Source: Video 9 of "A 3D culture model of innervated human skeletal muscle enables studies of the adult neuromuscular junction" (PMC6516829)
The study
The authors grow human muscle progenitors together with motor neurons made from human pluripotent stem cells, in a 3D hydrogel, and examine the muscle fibers, the nerve-muscle contacts and their acetylcholine receptors.

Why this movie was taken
To test a blocker on a two-week 3D co-culture. Only the muscle cells were transduced with the calcium sensor GCaMP6 (green, brighter when calcium rises, muscle-specific promoter). Glutamate (50 µM) is used to stimulate the motor neurons. Waglerin-1 (WTX-1, 1 µM) is a peptide that binds and blocks the epsilon (adult) subunit of the muscle acetylcholine receptor. Two recordings follow one another, named by on-screen labels: glutamate on Day 14, then WTX-1 followed by glutamate on Day 15. The yellow dotted outline marks the motor neuron cluster. Widefield epifluorescence, 4X objective; the methods give 12 frames per second at 37°C. No clock or scale bar is visible in the frames supplied; playback speed is unsure.

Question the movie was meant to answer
How does muscle fiber calcium behave on glutamate stimulation without and with Waglerin-1, and where in the tissue?

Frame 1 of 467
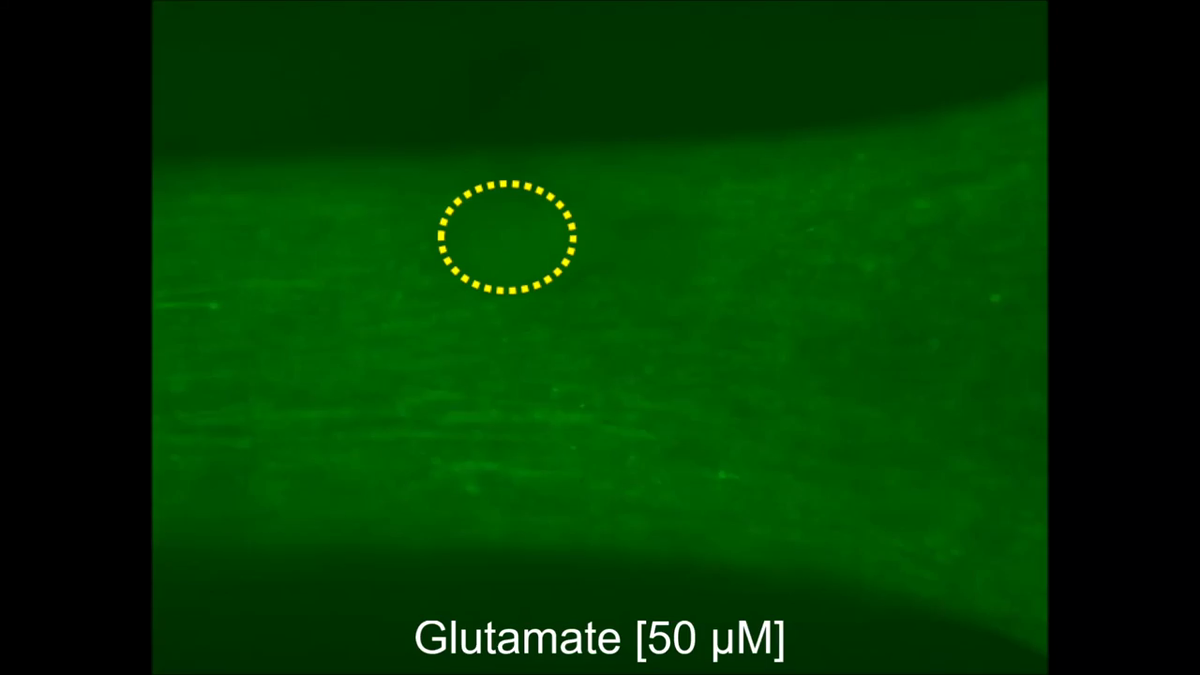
This tissue is a strip of human muscle fibers grown in a hydrogel with motor neurons, and the fibers are at or near rest. Only the muscle makes GCaMP6, so the fibers appear as faint parallel streaks along the tissue's long axis, while the outlined motor neuron cluster, lying near one edge, has no distinct signal of its own. The tissue broadens at one end, probably toward an attachment, where streaks give way to blurrier patches. A few brighter spots and short fiber segments could be cells with higher calcium or more sensor; one frame cannot separate these.

Glutamate should excite the motor neurons rather than the muscle. In known neuromuscular physiology, their axons then release acetylcholine, which opens receptors on the fiber; the depolarization spreads along the membrane and triggers calcium release from the sarcoplasmic reticulum, driving contraction. A GCaMP6 rise here would therefore report transmission across the nerve-muscle contact, and the fibers that light up would suggest which ones are innervated. Waglerin-1 later asks whether that transmission depends on receptors carrying the adult epsilon subunit rather than the fetal gamma. The label names glutamate, but the uniformly low signal shows no broad response yet, whether or not the drug has reached the neurons.

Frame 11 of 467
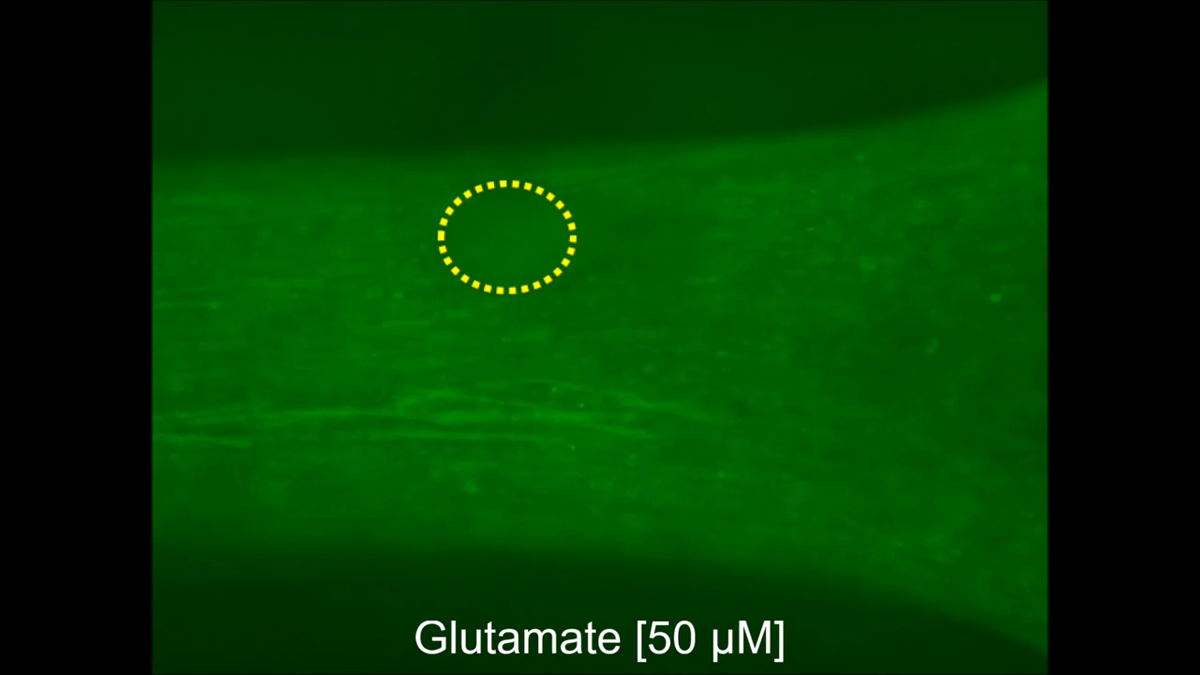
A small group of fibers has begun to raise its calcium, probably the first muscle response to the motor neurons. Several long fibers, running parallel on the far side of the tissue midline from the cluster, are brighter by about frame 7 and clearer still by 10, while most of the tissue stays near rest. Each active fiber lights over much of its visible length with no slow front, which fits a membrane action potential triggering sarcoplasmic reticulum release nearly everywhere at once, although each recorded image is held for about three frames, so a faster front could be missed.

Glutamate has probably just arrived. At frame 7 brightness also steps in the space outside the tissue, where there is no sensor, up on one side and down on the other; salt solution alone caused a similar step, without exciting fibers, in a companion recording.

The strongest fibers are not those touching the cluster. Axons may cross the tissue to reach them, though no axon is visible here and spontaneous firing, common in cultured myotubes, could look the same. A short fiber segment and a spot that were bright earlier dim meanwhile, so at least some of their brightness was probably calcium or focus, not just sensor amount.

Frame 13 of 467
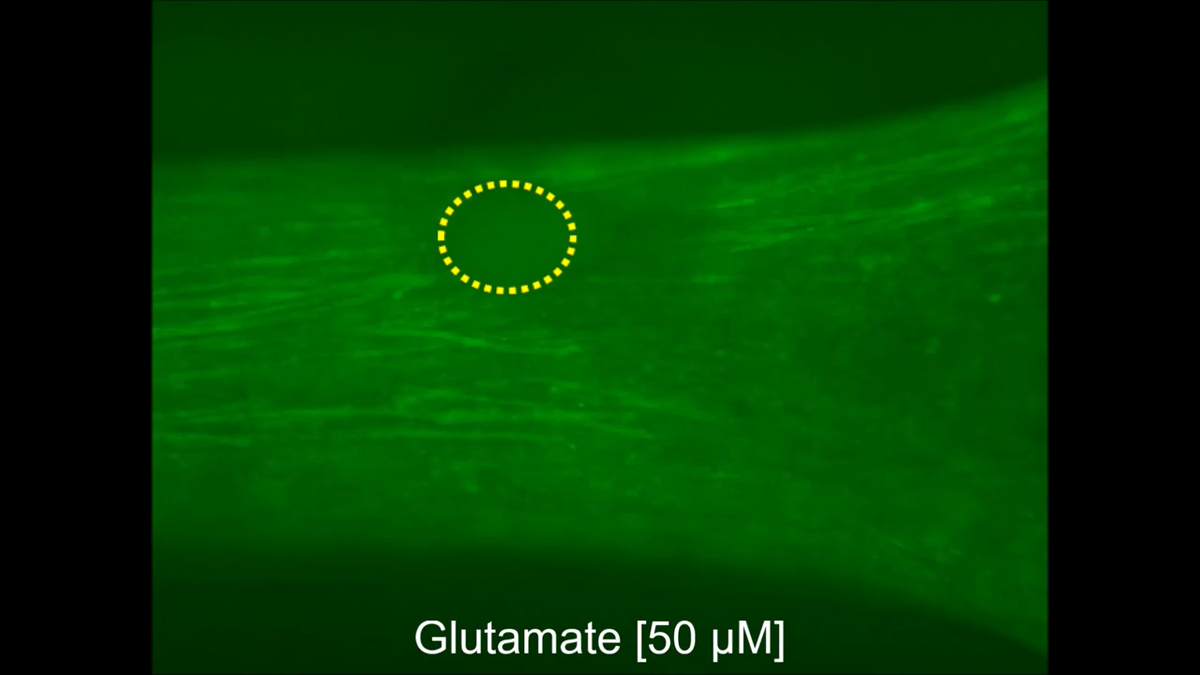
Many more fibers now raise their calcium almost together, which suggests a shared drive from the motor neurons. Within two frames, new streaks appear on both sides of the cluster along the tissue's axis: a bundle between cluster and midline toward the narrow end, several slanting fibers toward the broad end, and a brighter band along the nearby edge. The first group stays lit, while much of the far side and the center of the broad end remain dim.

Such near-synchrony in separate fibers is harder to explain by independent spontaneous firing, and glutamate exciting interconnected motor neurons could produce it by recruiting several axons at once. The recruits lie mostly on the cluster's half of the tissue, so the first group's distance from it no longer typifies the response. The outlined area itself stays dark, as expected where neurons lack the sensor. The slanting fibers also show that the broad end, which looked patchy at rest, contains aligned, excitable muscle.

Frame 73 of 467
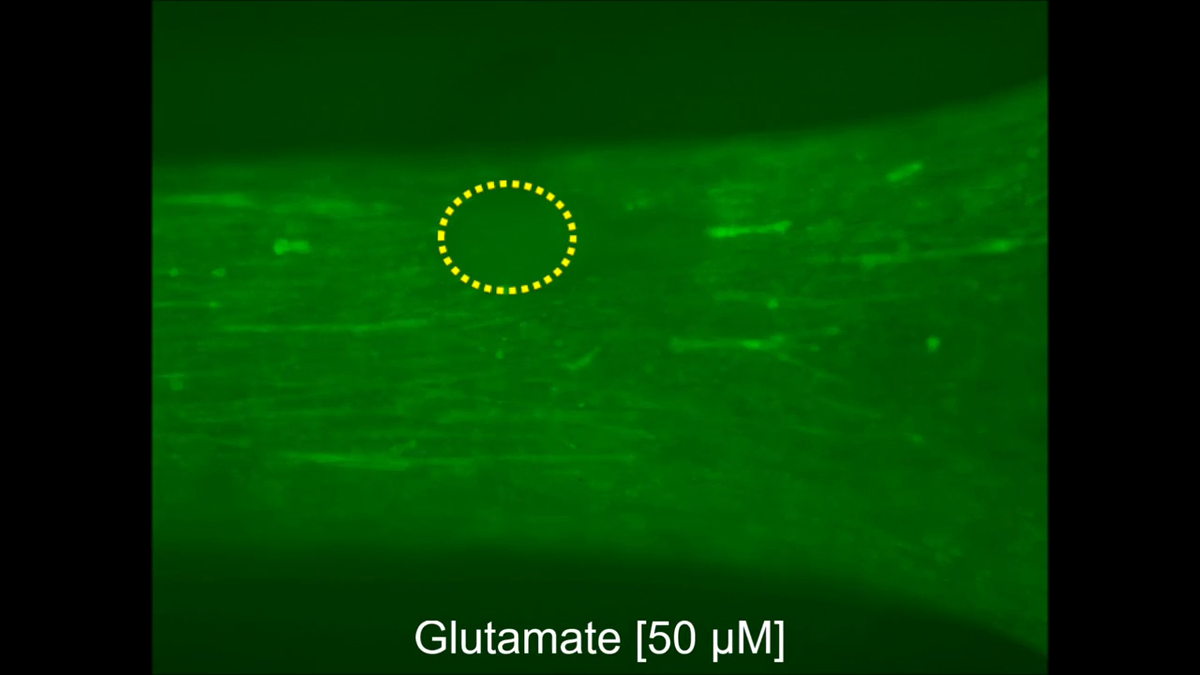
The muscle has passed from a shared calcium rise into staggered firing of individual fibers. The bundle beside the cluster strengthens by about frame 23, then fades over the next few tens of frames, as do the slanting fibers, presumably as the sarcoplasmic reticulum pumps calcium back. Meanwhile other fibers take turns. In the broad end, a wavy fiber is bright at frame 33, dims, and returns at 63, while a short cell nearby is bright at 43, nearly dark at 63 and bright again at 73. A far-side fiber also peaks around 63.

Repeated, out-of-phase flashes show that these cells recover and respond again. Motor neurons firing at different times under continued glutamate could drive this, but so could spontaneous myotube activity, so the later flashes are weaker evidence for transmission than the initial near-synchronous rise. The short, stubby cells are probably less mature myotubes, or fibers only partly in focus. Activity now reaches the center of the broad end, previously dim.

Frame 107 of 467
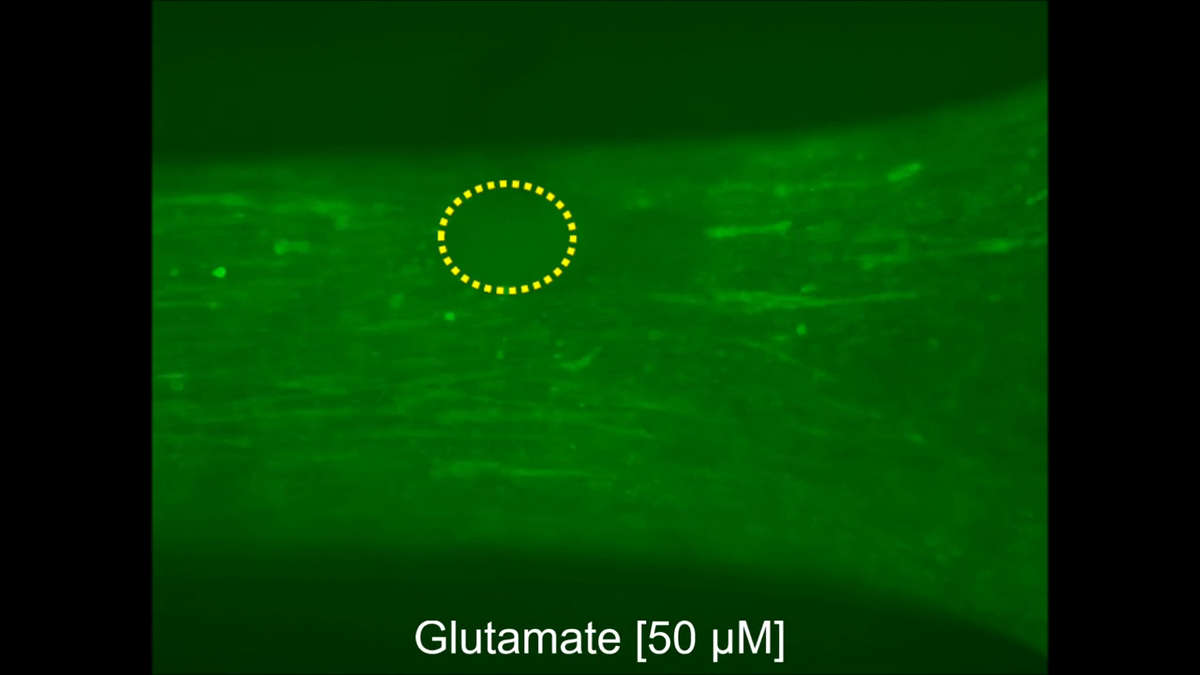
The fibers keep firing in turn, each with a quick calcium rise and a slower recovery, and several now repeat at steady intervals of their own. In the broad end, a closely paired set of long fibers, still only about half recovered at frame 73, jumps to bright along its length by 79, fades until about 97 and fires again by 100, about 24 frames apart as in its earlier flashes near 31 and 55. That asymmetry fits rapid sarcoplasmic reticulum release followed by slower reuptake, with the sensor's own decay adding to the tail. A wavy, slanting neighbor fires instead near frame 88, so adjacent fibers are activated separately rather than as one electrically coupled sheet.

Some timing looks shared, but it need not be. Fibers near and beyond the midline fire near 79 and 97, close to the pair, yet their interval is about 18 frames, so two different rhythms may simply be coinciding. The short cell in the broad end fires near 97, about 30 frames after its last flash, and a stubby cell in the narrow end near 94. Steady individual periods could come from intrinsic pacing, or from each fiber recovering at its own rate under continued motor neuron drive. Small rounded cells also flash, probably unfused or immature muscle cells with intrinsic calcium activity, so not every flash need report synaptic transmission.

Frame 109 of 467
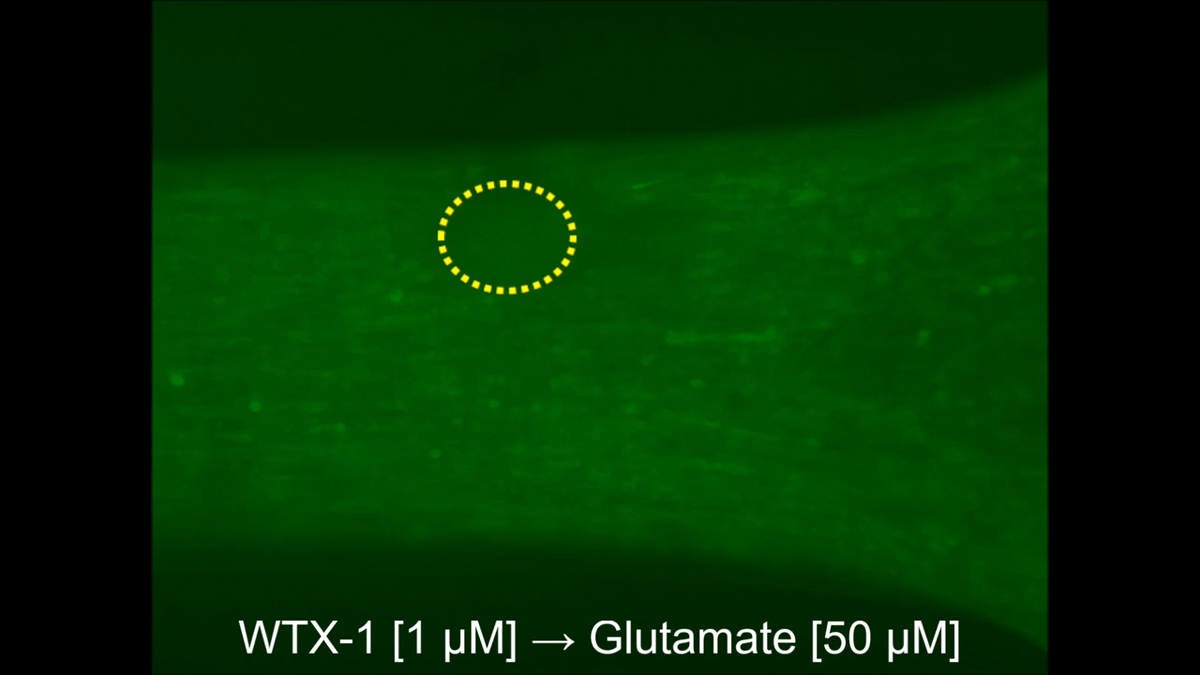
The muscle is now seen a day later, with Waglerin-1 present, and its fibers are at or near rest. The label changes between these two frames, so the abrupt loss of the bright fibers is a cut from Day 14 to Day 15, not calcium recovery or the drug acting. The tissue has a similar contour and cluster position, so it is probably the same culture. The paired long fibers and stubby cell that had been firing in the broad end no longer stand out; only a short fiber segment near the midline, a few faint streaks and scattered rounded cells do.

This resembles the quiet state at the start of the first recording, so it probably serves as the baseline before glutamate acts. Quiet alone cannot show a block. If adult epsilon-containing receptors carry most transmission, the coming glutamate response should be weak or absent; fibers relying on fetal gamma receptors should still respond. Overall brightness is also lower, but focus or exposure may differ between days.

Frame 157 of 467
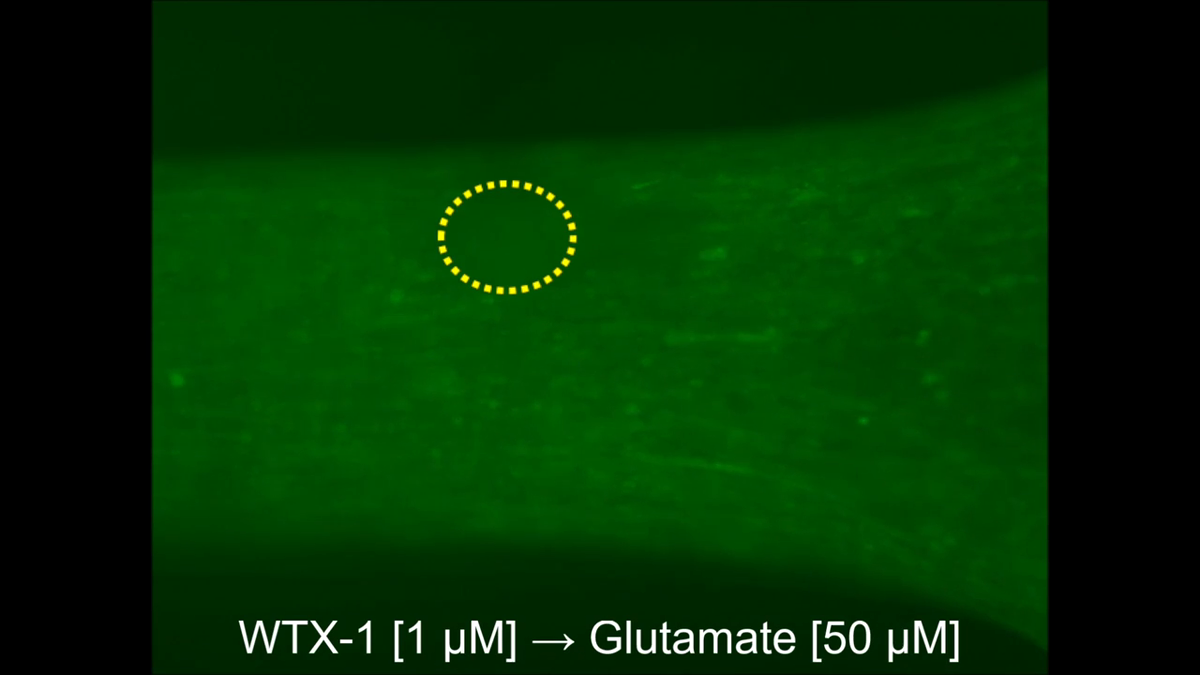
The muscle remains mostly quiet, with only isolated cells raising calcium one at a time. A stubby cell between the cluster and the broad end flashes by frame 117, fades by 141 and brightens weakly again at 157. A long curved fiber deep in the broad end lights by 125 and is nearly gone by 149, while a far-side fiber brightens around 141 to 149 and small rounded cells appear late. The muscle beside the cluster stays dim.

These flashes show that at least some cells can still release calcium and report it, so the quiet is not simply dead tissue or a failed sensor. Their scattered timing fits spontaneous myotube activity, though fetal-receptor transmission in a few fibers is possible. On Day 14 a shared rise came within about 13 frames; none has come in nearly 50 here. That would fit an epsilon-receptor block, but only if glutamate has already arrived, which the combined label does not reveal.

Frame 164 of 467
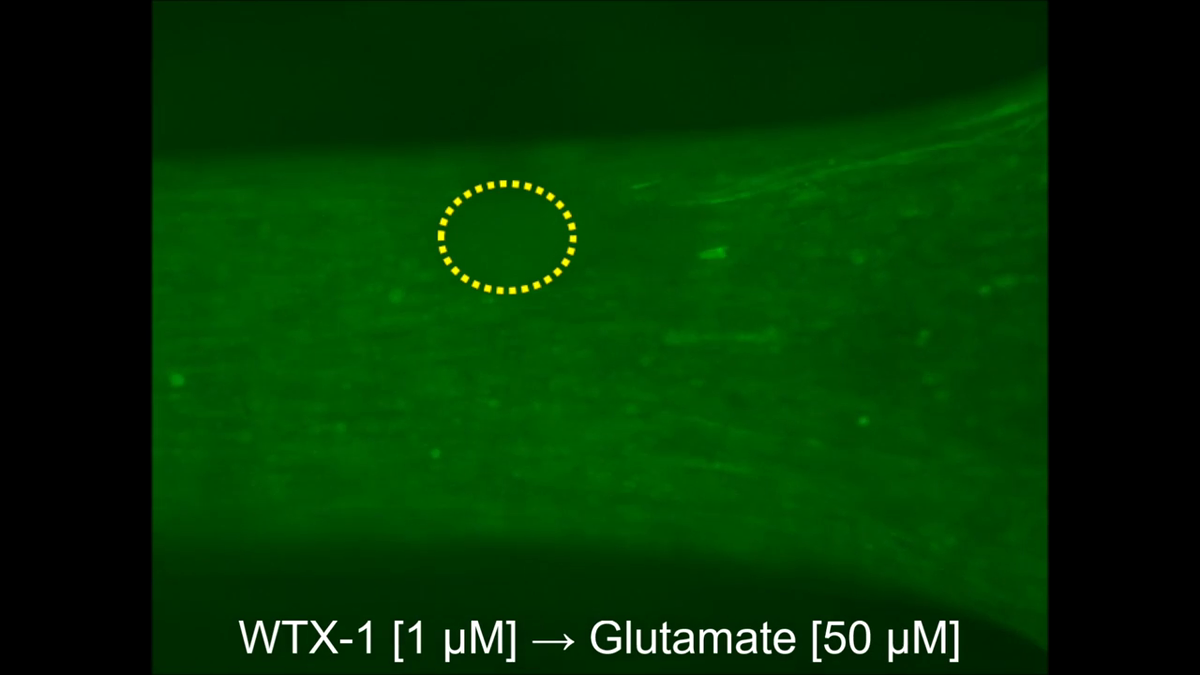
Glutamate has probably just reached this Waglerin-treated tissue, and a small bundle of long fibers at the cluster-side edge of the broad end is the only group that answers. At frame 159, and in the next images, the whole field brightens, including the space outside the tissue where there is no sensor. That is not muscle calcium; it resembles the step at frame 7 on Day 14, just before the first fibers fired, and the step caused by solution addition in a companion recording of this preparation.

A faint rise near the outer edge appears by about 162. At 164 at least two neighboring fibers light along much of their visible length, again fitting an action potential that triggers sarcoplasmic reticulum release. The bundle starts a short distance from the cluster and runs toward the presumed attachment. Elsewhere cells still act alone: the stubby cell, which also fired at 117, refires by 159 and stays bright.

Neighbors firing nearly together could share a motor axon, with transmission through fetal gamma receptors or incompletely blocked epsilon receptors; spontaneous or mechanically coupled firing remains possible. On Day 14 fibers on both sides of the cluster had joined within about six frames of the step. Five frames after it here, well under 1% of the tissue is active.

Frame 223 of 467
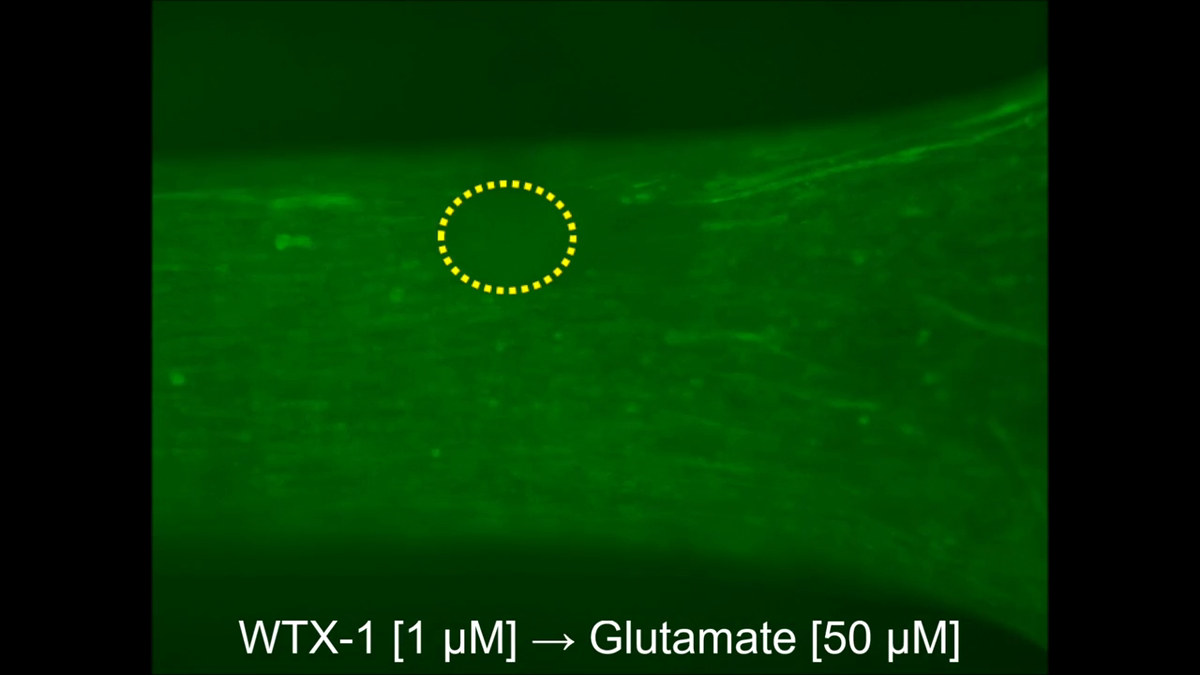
The muscle recruits fibers gradually in small, staggered groups, instead of the abrupt shared rise of Day 14. The actively firing share of the tissue climbs from about 0.2% at frame 157 to only about 2.5% by 200, whereas on Day 14 it passed 4% in a single recorded image. The edge bundle brightens further by 172, dips, then fires again near 187 and 219, so its long elevation comes at least partly from repeated firing. A wavy fiber near the midline lights at about 177 with a rounded cell nearby, a slanting neighbor by 192, the stubby cell and adjacent short fiber at 197 to 199, when some far-side fibers also glow, then a stubby cell and an edge streak in the narrow end at 209 to 217. The muscle immediately around the cluster stays mostly dim.

Two cells were already firing before the probable glutamate arrival at 159: the stubby cell, which flashes near 117, 159 and 197, and the deep curved fiber, near 124, 174 and 217. Their separate rhythms suggest intrinsic pacing. Most of the others start only after 159, so late or weak motor neuron drive through fetal or unblocked receptors could have started them.

Slow, limited recruitment with the cluster's own neighborhood silent fits an epsilon-receptor block with residual activity. Because arrival is inferred rather than labeled, a delayed response is less likely but not excluded.

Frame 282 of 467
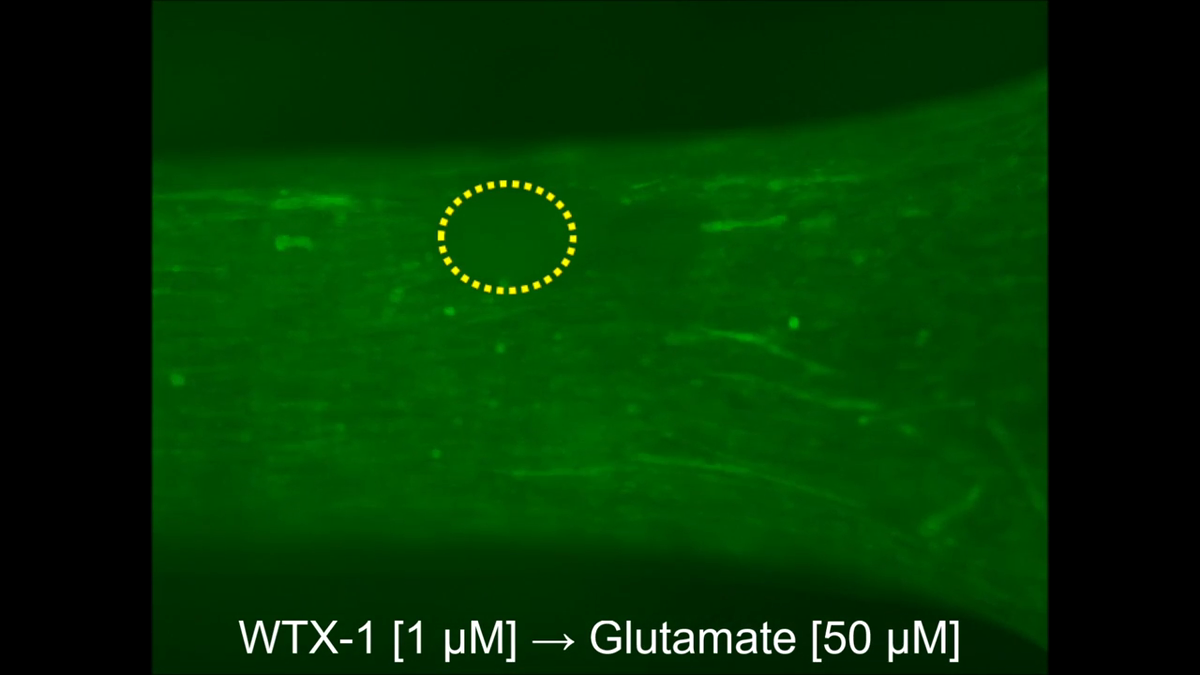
The muscle still fires cell by cell, and its repeats are quickening rather than merging into a shared rise. The edge bundle's third calcium rise decays after frame 224, is mostly gone by 242 and does not return, so that bundle has stopped responding even as others continue; the streak lit near 280 is a separate fiber closer to the cluster.

Between the cluster and the broad end, the stubby cell fires near 229 and 262 and the adjacent short fiber near 234 and 269. The short fiber's lag has widened from about 2 frames in their first shared cycle to 5 and then 7, so their near-coincidence was not a fixed delay and argues against tight electrical coupling. The stubby cell's interval, first about 42 frames, is now about 33, and the deep curved fiber's falls from about 50 to 32 and then 35. The wavy midline fiber fires near 227, 252 and 274, and a narrow-end stubby cell near 239 and 269. Quickening in cells that are far apart suggests a tissue-wide influence, perhaps continued neural drive, warming or the fresh solution; the movie does not say which.

Far-side fibers rise near 232 and repeat. Muscle around the cluster stays mostly dim, consistent with reduced transmission.

